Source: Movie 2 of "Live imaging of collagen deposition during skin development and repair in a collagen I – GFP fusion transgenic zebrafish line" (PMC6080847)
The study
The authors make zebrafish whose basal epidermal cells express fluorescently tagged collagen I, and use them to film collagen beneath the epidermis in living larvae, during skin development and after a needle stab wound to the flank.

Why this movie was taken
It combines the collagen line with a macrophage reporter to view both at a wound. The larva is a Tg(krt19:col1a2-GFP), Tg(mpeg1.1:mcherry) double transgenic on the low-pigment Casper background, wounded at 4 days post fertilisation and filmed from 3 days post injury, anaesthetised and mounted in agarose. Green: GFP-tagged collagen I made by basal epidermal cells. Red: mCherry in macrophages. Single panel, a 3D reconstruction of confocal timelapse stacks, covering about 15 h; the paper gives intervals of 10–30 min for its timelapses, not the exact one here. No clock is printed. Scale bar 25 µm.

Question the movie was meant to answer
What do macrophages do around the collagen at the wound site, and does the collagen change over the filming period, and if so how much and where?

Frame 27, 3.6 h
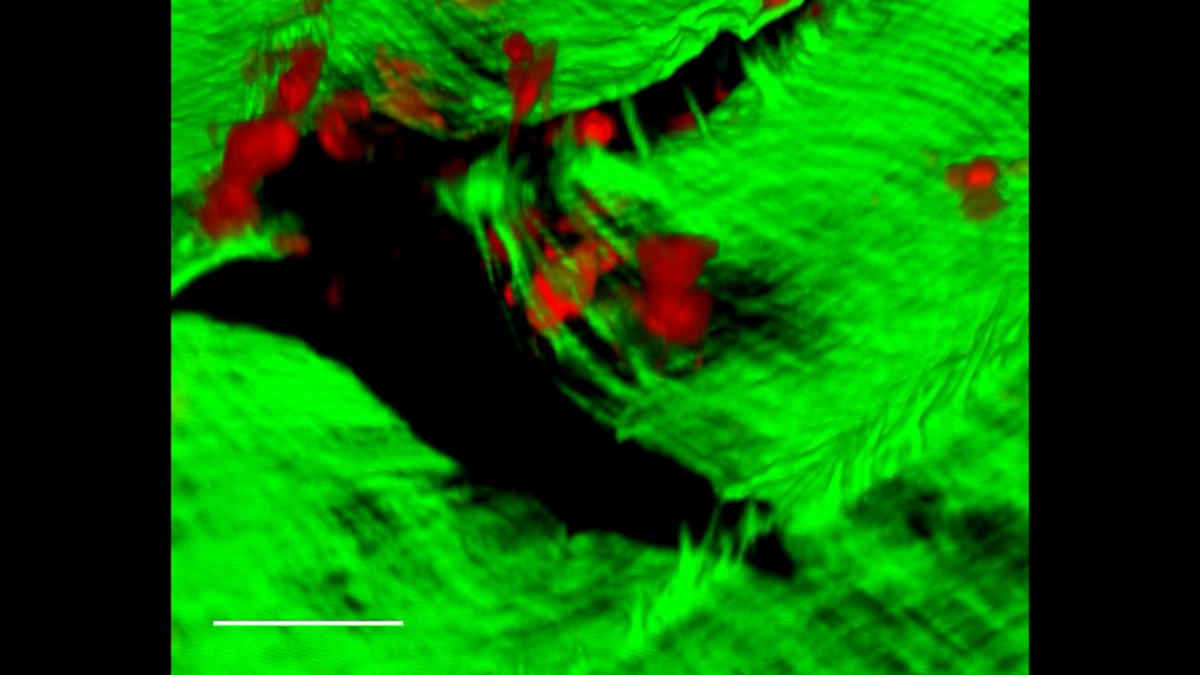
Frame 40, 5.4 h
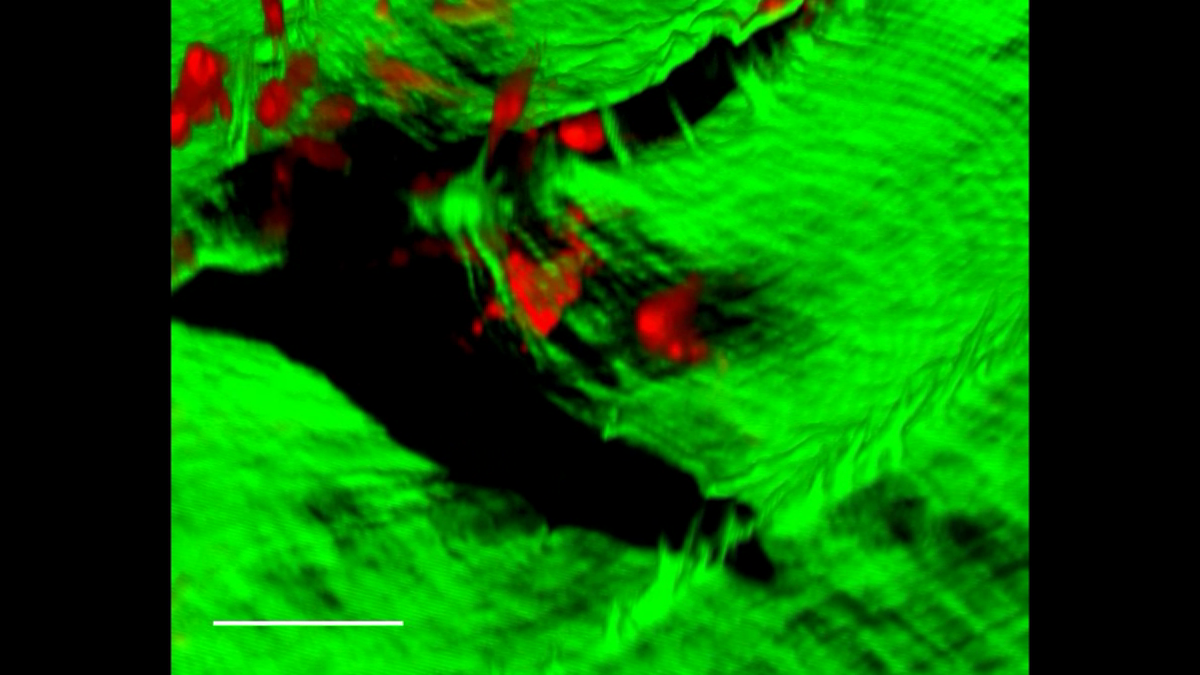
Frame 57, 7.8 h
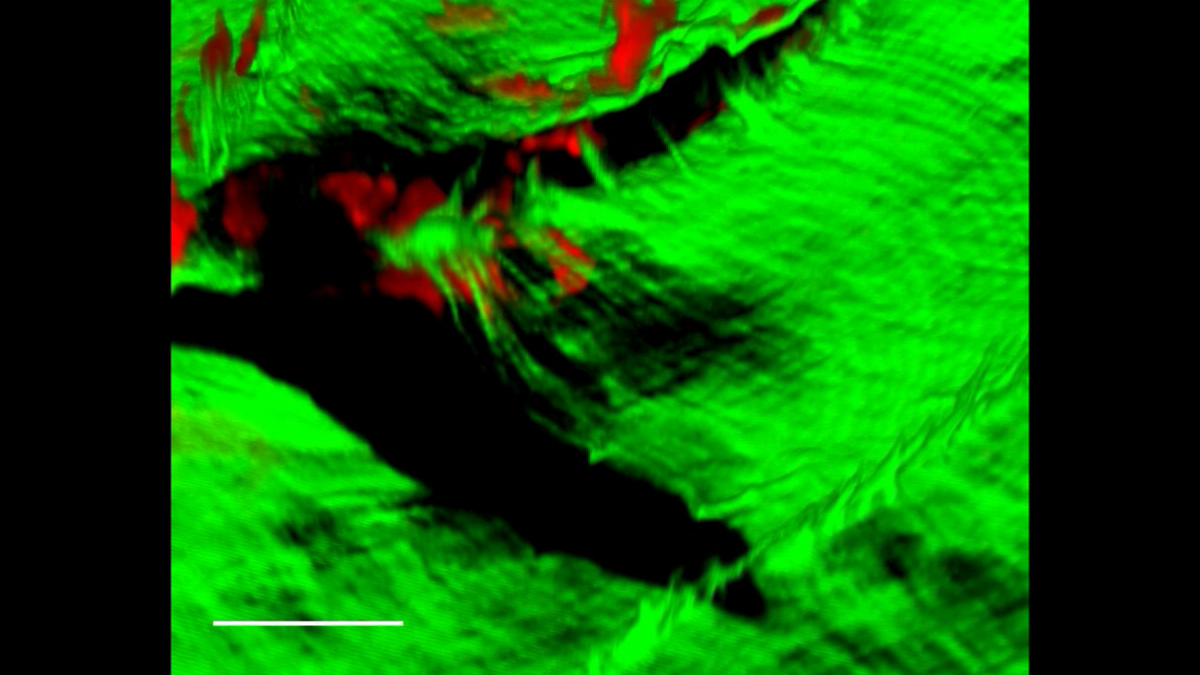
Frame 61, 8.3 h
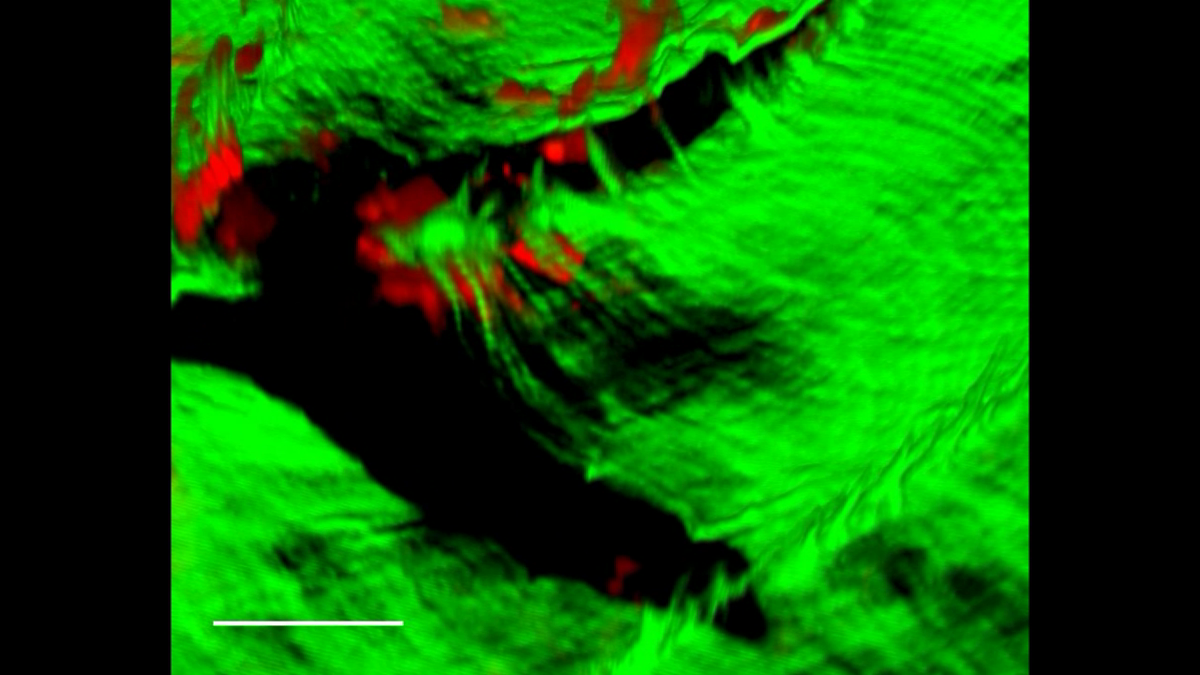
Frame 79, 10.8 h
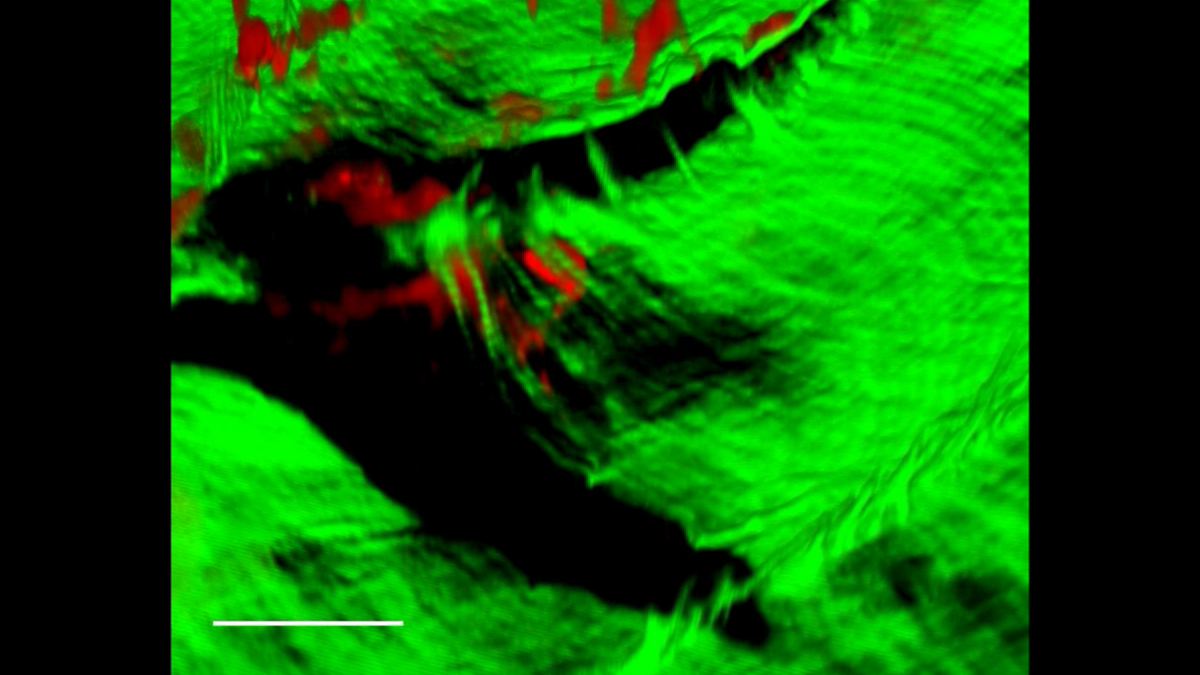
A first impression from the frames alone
Bridging fibres lose contact as the knot shifts away, suggesting release of local tension. Seen: the link is drawn into a thin fibre by 5.4 h. A macrophage is wedged between knot and neighbouring collagen near 6.7 h. By 7.8 h two fibres fall several micrometres short of the far sheet. Most of the knot's shift falls between 7.2 and 7.8 h and exceeds the far sheet's, while two remote strands keep their span. Inference: this looks like failure and recoil of a loaded fibre, possibly weakened or pushed by the macrophage. If so, collagen bridges in a day-3 larval wound carry tension and repair includes local breakage. Much of the matrix moves in the same step, so tilt is a serious alternative.

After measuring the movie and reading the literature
Collagen bridges part unevenly; breakage not shown
In one healing fish-larva wound, both thin collagen strands crossing a slit lose visible contact, one gradually before the supposed snap and one on and off, and the snap itself is a moment when the whole slit widens, so breakage under tension is not shown but not ruled out.

The decisive tests come first because they are missing: without raw stacks, cutting, or macrophage and protease controls, neither breakage nor its cause can be established. There is one animal and one movie, with 25 distinct images about 37 min apart.

What is seen is real in part. Two of two thin fibres joining the knot to the facing sheet eventually lose visible contact, while two of two thicker strands never visibly part. A macrophage lies beside the knot just before the reported event.

The reported snap mixes several events. The middle fibre's contact declines from the first image and is nearly gone by 5.4 h, before the macrophage wedge; it comes close again at f49, then a lasting gap of about 2.5 µm opens at f57. The left fibre weakens, disappears at f61, touches again at f83 and f96, and is absent from f100. Nor do the remote strands hold their span: strand 1 lengthens about 20% and strand 2 about 12% in that step.

Most of the knot's movement is shared by its own sheet, leaving about 1.1 µm. That remainder counts against a purely trivial reading: it is the largest of 24 steps, and though its vertical part reverses at once, some leftward offset remains and later grows. The slit also stays wide after the step even when the sheet moves back: strand length follows sheet position before the step (r=0.89) but not after it (r=-0.40). So a simple reversible tilt is not enough. Real widening, flex of the mounted larva and parallax between depths all remain possible.

Tension release is thus less likely but not excluded, at about 0.15. The strongest evidence against it is order: the middle contact read zero at f40-f44 with no change in strand length, and the left contact comes back. Its best support is that the middle gap and the knot's leftward offset change together (stepwise rho -0.51, p=0.012), but left contact shows no such link (rho -0.12). Contact intensity is itself weak evidence, because an intact strand fell to 18 at f57 without visibly breaking.

The nearest paper is the source itself, which already describes released tension at wound margins, linkers and tethers, but no bridge parting. Work in the same line shows macrophages containing collagen. What is left is a modest, unreplicated description of two thin bridges losing contact near a widening slit. Interest is low.

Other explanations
1. Tension release: loss of the bridges lets the slit gape and the knot shift. For: largest relative knot step of 24; lasting widening; the middle gap tracks the knot's leftward offset (rho -0.89; stepwise -0.51, p=0.012), though both also change with time. Against: the middle contact was lost or nearly lost two images earlier without opening; left contact does not track the knot stepwise (rho -0.12, p=0.58) and returns; vertical knot motion reverses at once. One 37-min step cannot resolve recoil. About 0.15.

2. Slow thinning or local degradation of the middle bridge. For: 5 h decline. Against: intact strand 1 also varies (117-150 early, 18 at f57, 33 at f109) without visible breakage, so intensity is not proof. About 0.2 for the fading, compatible with the best reading.

3. Macrophage pushes or weakens the bridge. For: it is there at f49-f53. Against: the middle link had declined long before and the whole sheet moves. No test without macrophages. About 0.05.

4. Red cells hiding green: rejected for the lasting gap (almost no red at f66-f79), but it may lower earlier values.

5. Fibres continue at another depth: untested and not excluded.

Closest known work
PMC6080847 (opened; nearest): same movie; reports tension release at wound margins and collagen linkers and tethers. What is left: two thin bridges losing visible contact around day 3, with slit widening.
PMC6581915 (opened, passages): same collagen line with macrophages; macrophages contain collagen and use proteolysis or existing weak spots. Different: pre-neoplastic skin, no bridges parting.
PMC5790375 (opened, passages): moving collagen projections in amputated fins; they extend rather than part.
PMC13734012 (search abstract only): laser-cut recoil of tendon collagen, the kind of test missing here.
PMC6478854 (search abstract only): macrophages migrate to deforming collagen in gels.

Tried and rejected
Trackers that slipped (upper-left texture, left sheet at the image border, points sliding on the far edge, strand-2 top after f57) were not used. Column slit widths fail late, when the column crosses strands. Link measure controls: intact strand 18-150, empty slit 0-15; a low value is therefore not proof of rupture. I had read the knot's excess as mostly gone by the next image and the slit as following sheet position throughout; a check and a re-reading of a check reject both, and I also first labelled the finding an artefact, which the data do not prove.

